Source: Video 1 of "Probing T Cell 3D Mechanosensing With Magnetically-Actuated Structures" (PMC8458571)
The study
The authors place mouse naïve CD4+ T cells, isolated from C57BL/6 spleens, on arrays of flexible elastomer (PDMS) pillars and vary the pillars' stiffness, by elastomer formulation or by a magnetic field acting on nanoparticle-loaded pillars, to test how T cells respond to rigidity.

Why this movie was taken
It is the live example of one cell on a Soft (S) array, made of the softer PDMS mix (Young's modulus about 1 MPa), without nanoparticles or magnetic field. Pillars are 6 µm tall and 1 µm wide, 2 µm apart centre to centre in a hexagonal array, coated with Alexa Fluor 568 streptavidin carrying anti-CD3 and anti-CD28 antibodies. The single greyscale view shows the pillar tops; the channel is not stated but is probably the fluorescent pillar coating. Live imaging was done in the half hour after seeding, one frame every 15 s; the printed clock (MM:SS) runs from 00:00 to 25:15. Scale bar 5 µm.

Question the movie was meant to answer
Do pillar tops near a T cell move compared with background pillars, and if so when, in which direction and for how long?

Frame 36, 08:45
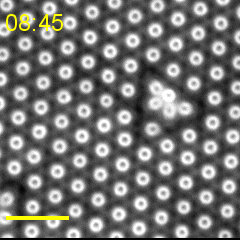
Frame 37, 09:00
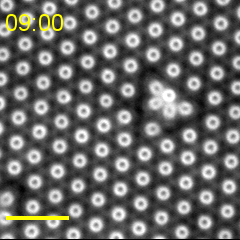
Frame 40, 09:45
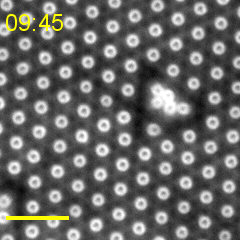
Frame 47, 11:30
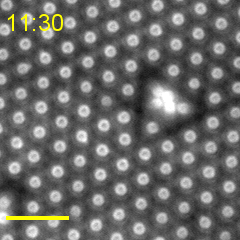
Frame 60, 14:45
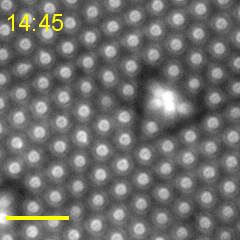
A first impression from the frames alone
The cluster reopens before its tops touch but not afterward, suggesting a contact latch. Frames: the inner tops parted at 05:15 and 08:45, when they were still about 1.15–1.4 µm apart. After closing to about 1.0–1.1 µm by 10:00, with tops about 1 µm wide, no parting is resolved for 15 minutes. Established: soft, closely spaced PDMS pillars can stick laterally once their tops touch. Inference: a brief contraction could bend the pillars past a contact threshold, after which adhesion stores the deformation with little continuing force. The array would then work as a latch recording peak pull, and late bends would overstate force. The stiffer arrays would latch less often, which could bias a comparison of stiffness.

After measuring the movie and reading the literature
Pillars pulled together stay together; no latch shown
Under one T cell, five flexible posts drawn together hold nearly still, but one post touching no other goes quiet at about the same time and stays bent, so sticking between posts is not needed to explain the stillness, though weak sticking is not excluded.

What is untested comes first. This is one cell, without an inhibitor, cell detachment or wider spacing, so neither a latch nor a steady pull is demonstrated as the cause.

The reader's sequence is largely there. I located six tops in every frame, and openings as small as 0.05 µm added to synthetic clusters were recovered. The tops close, reopen twice by about 0.1 µm, close to 1.0-1.1 µm by 10:00 and stay near there. Four of six tracked pairs come close enough for contact to be plausible. The statement that they never reopen is weaker: an opening of 0.07-0.10 µm at 17:30-18:15 follows focus and cannot be read either way, and six minutes are blurred.

The latch does not follow. One pillar under the cell, F, touches nothing, yet in sharp frames its step falls from 0.040 to 0.010 µm, as in the other five tops. It stays bent about 0.35 µm towards the cluster. Only a continuing pull, about 0.24 nN by the paper's spring constant, would keep it there (inference). It also relaxes with the cluster in both reopenings.

Some measurements go against a single cell-wide switch. Change points agree only roughly (frames 40-52 for B, D, E and F), A's is later and C shows no fall by that test. At frames 41-45 F loosens while D tightens. F reports the edge, not the force on the five.

Movie S2 shows a cell pushing tops outward on a Hard array. Pair motion drops after contact in six of six, which suits either a stop or sticking. After frame 106 all six reopen by 0.06-0.16 µm without a focus change, and four of six displaced neighbours spring back. None fully separates. Contact there is at least partly reversible, but weak sticking is not excluded.

I favour a steadier pull with the close tops as a stop (about 60%), and give a latch as main cause about 15%. Clustering of polymer pillars by tip adhesion is known without cells. The paper reports contraction and its stability, and inhibitors given before seeding, but not sticking. Its Fig. 2B trace for this movie does not match my timing, for unknown reasons.

The deciding experiment is to inhibit actin or detach the cell during the hold and compare touching with non-touching pillars under the same cell.

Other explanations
1. Contact latch by PDMS sticking as main cause: about 15%. For: 4 pairs stop near one top width and never part by more than about 0.1 µm in 15 min; in Movie S2 pair-distance steps are lower after pairs first pass 1.05 µm in 6 of 6 (e.g. 0.167 to 0.019 µm), and no pair fully separates; lateral collapse is known for polymer pillars. Against: F quiets without contact; A-B and B-C hold at 1.1-1.24 µm. In Movie S2 6 of 6 pairs reopen 0.06-0.16 µm (pair noise 0.006-0.017 µm; focus correlation -0.05 to 0.08 in five, 0.39 in one), and 4 of 6 pushed neighbours spring back from 0.20-0.36 to 0.04-0.09 µm by frame 113; the other two do not clearly (0.15 to 0.11; 0.08 to 0.10). Pairs still overlap, so weak sticking survives this test.

2. Steric stop alone: about 15%. For: plateaus near 1 µm in both movies and the 6 of 6 fall in step size. Against: it cannot quiet F; Movie S2 pairs later go to 0.6-0.8 µm in projection.

3. Focus or saturation hiding later motion: about 10%. For: blur in frames 43-68, 1-5% of cluster pixels saturated. Against: the fall persists in sharp frames 69-82.

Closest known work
PMC8412302 (opened) is nearest: polymer micropillars show pairwise collapse and clustering, tips adhering when adhesion beats bending. Same: bent neighbours held by tip adhesion. Differs: sliding silicone finger, no cell, not live. What is left as new would be cell-driven adhesion storing a false force signal, which is not shown here.

PMC8458571 (source, opened): same movie; contraction and stability reported, not sticking.

PMC5056408 (opened): limits of pillar methods; no latch in the passages read.

PMC3926067 (Bashour 2014, T cell traction): seen only as a citation in a check, not opened.

Ten searches of titles and abstracts found no cell-driven pillar latch.

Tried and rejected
Drift: up to about 0.2 px, removed. Splice: the big change at frames 68-69 is a refocus. Saturation: down-weighted; clipped synthetic clusters recovered. Focus: the frame 71-74 wobble was not counted as reopening. Exact synchrony of F with the cluster: rejected after change points. Movie S2 neighbour recoil: my first figures were not drift-corrected; repeated with correction, it holds for 4 of 6. Two lattice pillars near (126,115) and (128,90) move by 0.26 and 0.16 µm at frame 27 and then quiet without contact; consistent, but whether the cell touches them is not seen. A time-reversed Fig. 2B: not claimed, since the periods do not line up.

